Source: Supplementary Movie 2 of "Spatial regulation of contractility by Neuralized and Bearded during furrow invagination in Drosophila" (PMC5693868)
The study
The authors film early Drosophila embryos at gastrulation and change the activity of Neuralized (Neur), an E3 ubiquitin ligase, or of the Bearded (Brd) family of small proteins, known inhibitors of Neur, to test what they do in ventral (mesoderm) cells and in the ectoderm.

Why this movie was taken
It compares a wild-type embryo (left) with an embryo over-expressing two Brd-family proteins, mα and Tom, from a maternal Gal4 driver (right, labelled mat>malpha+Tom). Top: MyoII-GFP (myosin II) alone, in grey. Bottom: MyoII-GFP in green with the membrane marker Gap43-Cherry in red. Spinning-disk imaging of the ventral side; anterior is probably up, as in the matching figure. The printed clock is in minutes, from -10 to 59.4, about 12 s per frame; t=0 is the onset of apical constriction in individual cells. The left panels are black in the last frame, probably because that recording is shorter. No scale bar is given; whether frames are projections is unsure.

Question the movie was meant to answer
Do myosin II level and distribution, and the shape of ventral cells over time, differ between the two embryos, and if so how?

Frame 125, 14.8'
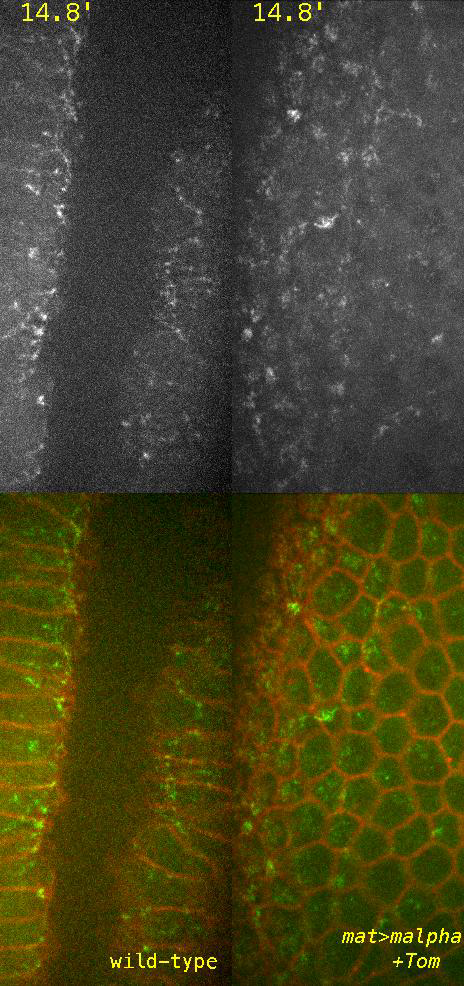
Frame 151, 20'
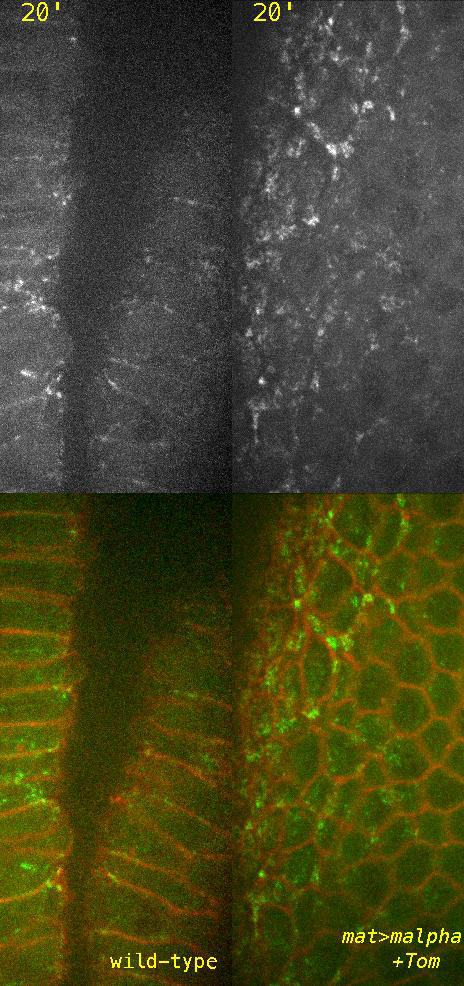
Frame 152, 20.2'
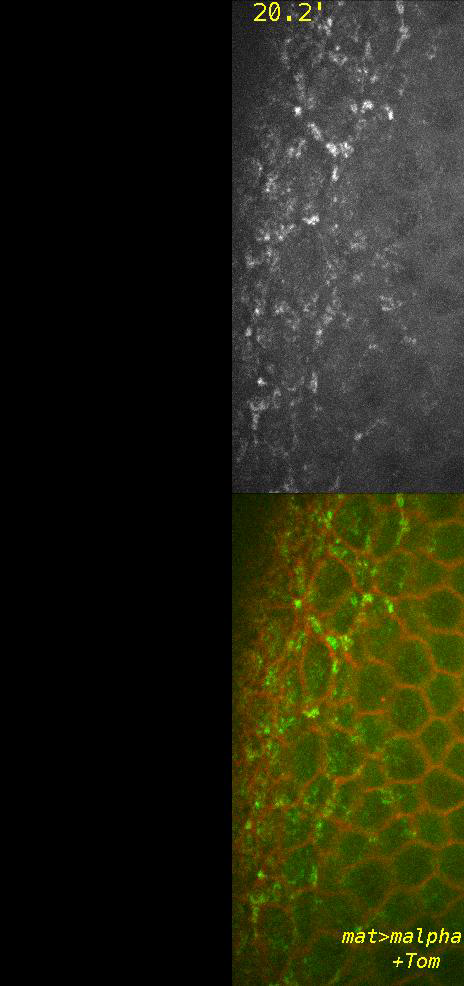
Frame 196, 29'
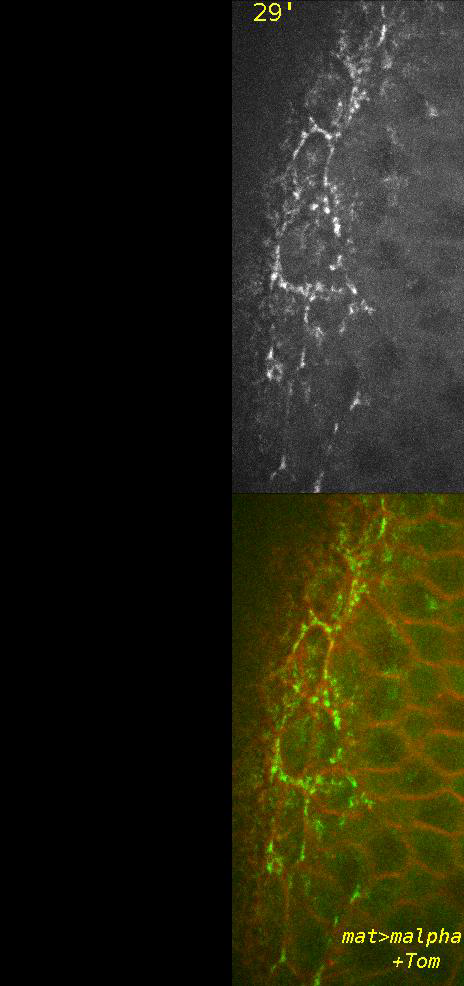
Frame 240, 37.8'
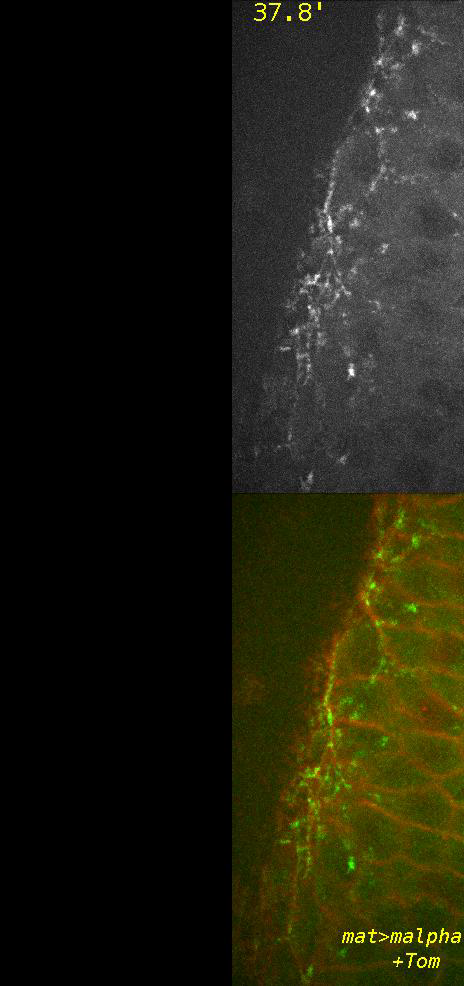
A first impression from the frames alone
Myosin arcs outline individual large apices that have not constricted, and these cells then collapse late. Seen: from about 23' MyoII-GFP leaves the scattered-patch pattern and forms arcs, at 27.6-31.6' almost closed rings, around a few large apices. One ring has a sharp bar across its posterior border. The enclosed apices carry less myosin than the arcs and narrow by about 32-35'. The wild-type sheet shows no comparable rings in the sampled frames; its large laggards at 7.6-7.8' sit inside a general meshwork. Inference: either real junctional cables form where weakly contractile cells meet strongly contractile ones, or the arcs are the collapsed apices of neighbours squeezed around a yielding cell. A cable would mean uneven Neur inhibition creates a new kind of interface, with late constriction driven partly from outside the cell.

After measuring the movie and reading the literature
Myosin rings are mostly squeezed neighbouring cells
In a fly embryo with weakened contraction, bright myosin outlines appear around a few cells that stay large, mostly where smaller neighbours have shrunk to thin, myosin-filled slivers, while the large cells themselves keep their size until the tissue rolls into the furrow.

In this embryo, excess Brd proteins weaken contraction in the ventral sheet: some cells shrink their outer faces while others stay large. The first reader saw myosin arcs around the large cells and proposed either a new cable or squeezed neighbours.

The limits come first. This is one embryo, and no other movie opened shows the genotype with myosin. A test over all borders gave weak support: borders between large and shrunken cells had more myosin than large-large borders at 2 of 6 frames from 150 onward (p=0.016 and 0.02, uncorrected), and some shrunken neighbours had dim borders. Tension and depth could not be tested.

The arcs are real. In 3 of 3 large cells, border myosin equals the centre early and exceeds it later (A: 84 vs 83, then 113 vs 84). Panel shift, saturation and repeated frames do not explain this.

Two details change. The lower ring encloses two cells, L and R, and their shared membrane is dim (86, against 116 outside). Collapse of the enclosed cells is not confirmed: 0 of 3 had collapsed by frame 204. The paper's own track of cell A stays large to about 33 minutes. L and R narrow later, as the sheet tips over the furrow lip; constriction is not excluded.

What collapses is the neighbours, 5 of 5 named. Three of four arc stretches trace to them: the knot is cell C, the posterior bar is W1, W2 and W3, and L's left line starts inside a neighbour before its two membranes merge. The brightest large-large border at frame 188, A-26, lies where cell N had been. This fits the first reader's second alternative.

A's right side is the exception. Myosin already lies on the membrane at frame 156 while N looks 18 px wide, with a weaker far side. That could be a local cable. It could also be depth: R's myosin sits about 9 px off its red outline, so red may show a deeper level.

Wild type is not blank: some large cells develop a border excess just before closure, so the pattern may be an exaggerated normal one.

The source paper goes further than its main text suggests. Supplementary Fig. 3 plots A as large and myosin-poor, and two neighbours as shrinking with strong pulses. Chains of constricted cells wrapping unconstricted ones are published for optogenetic inhibition. What remains new is small: the arcs are traced to specific neighbours. The original stack at A's right border would settle the cable question.

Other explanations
1. True junctional cable where a weak cell meets a strong one (about 20%; may coexist). For: 1 of 4 arc stretches. On A's right, myosin moves from 4-6 px inside N (frames 124-132) to the membrane at x=332 (frame 156) while N's far side is still at 350 and weaker (17 vs 69 above background). It also fits the dark L-R border and, weakly, the sheet-wide difference. Against: N then closes, so the line is also N's remnant; R's myosin is about 9 px off its red outline at frame 196, so red may report a deeper level and N may already be closed apically.
2. Normal meshwork running along the furrow and detouring round large cells (compatible with the best explanation, not separable here). Three wild-type large cells show a border excess at frame 92 (136 vs 117, 108 vs 90, 109 vs 98), not far below A's 29; so 'wild type shows nothing comparable' is too strong. Other wild-type large cells show little (e.g. 89 vs 90, 112 vs 110).
3. Imaging artefact (panel shift, saturation, repeated frames): under 3%.
4. Large cells constricted late from outside: no support before frame 204 (0 of 3 shrink); after that, tilt and constriction cannot be separated for L and R.

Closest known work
PMC8284804 (opened), the nearest: constricted cells wrap around a cluster of unconstricted, expanded cells after strong optogenetic loss of contractility, in model and re-analysed images. Same: constricted neighbours enclosing cells that do not constrict. Differs: large light-treated zone, cell shape rather than myosin, not Brd. What is left as new: tracing myosin arcs round single non-constricting cells to named shrunken neighbours, in one Brd embryo.
PMC5693868 (source, opened): plots A and two neighbours; does not describe the arcs in what I read.
PMC4445457 (opened): clustered neighbouring pulses may act as a temporary 'corset'; different perturbation.
PMC5282066 (abstract only): myosin at interfaces between differently fated cells in imaginal discs; precedent for the cable reading.
PMC5440693 (abstract only): actomyosin fibres and tension along the furrow.

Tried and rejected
First watershed oversegmented; areas discarded. Second started at frame 100 and was checked on overlays. Sheet-wide border test: first run crashed, second gave p below 0.05 at 2 of 6 frames from 150 on (frame 120 had only one large-small border). It is confounded by late outlines being approximate and by vanished cells: A-26 counts as large-large although N lies collapsed between. Not tested: mosaic clones, laser cuts, depth. Wild-type comparison limited to frames 74-92. Repeated frames, saturation and panel shift rejected as causes. A complete cable round a single lower cell rejected: the ring holds two cells.

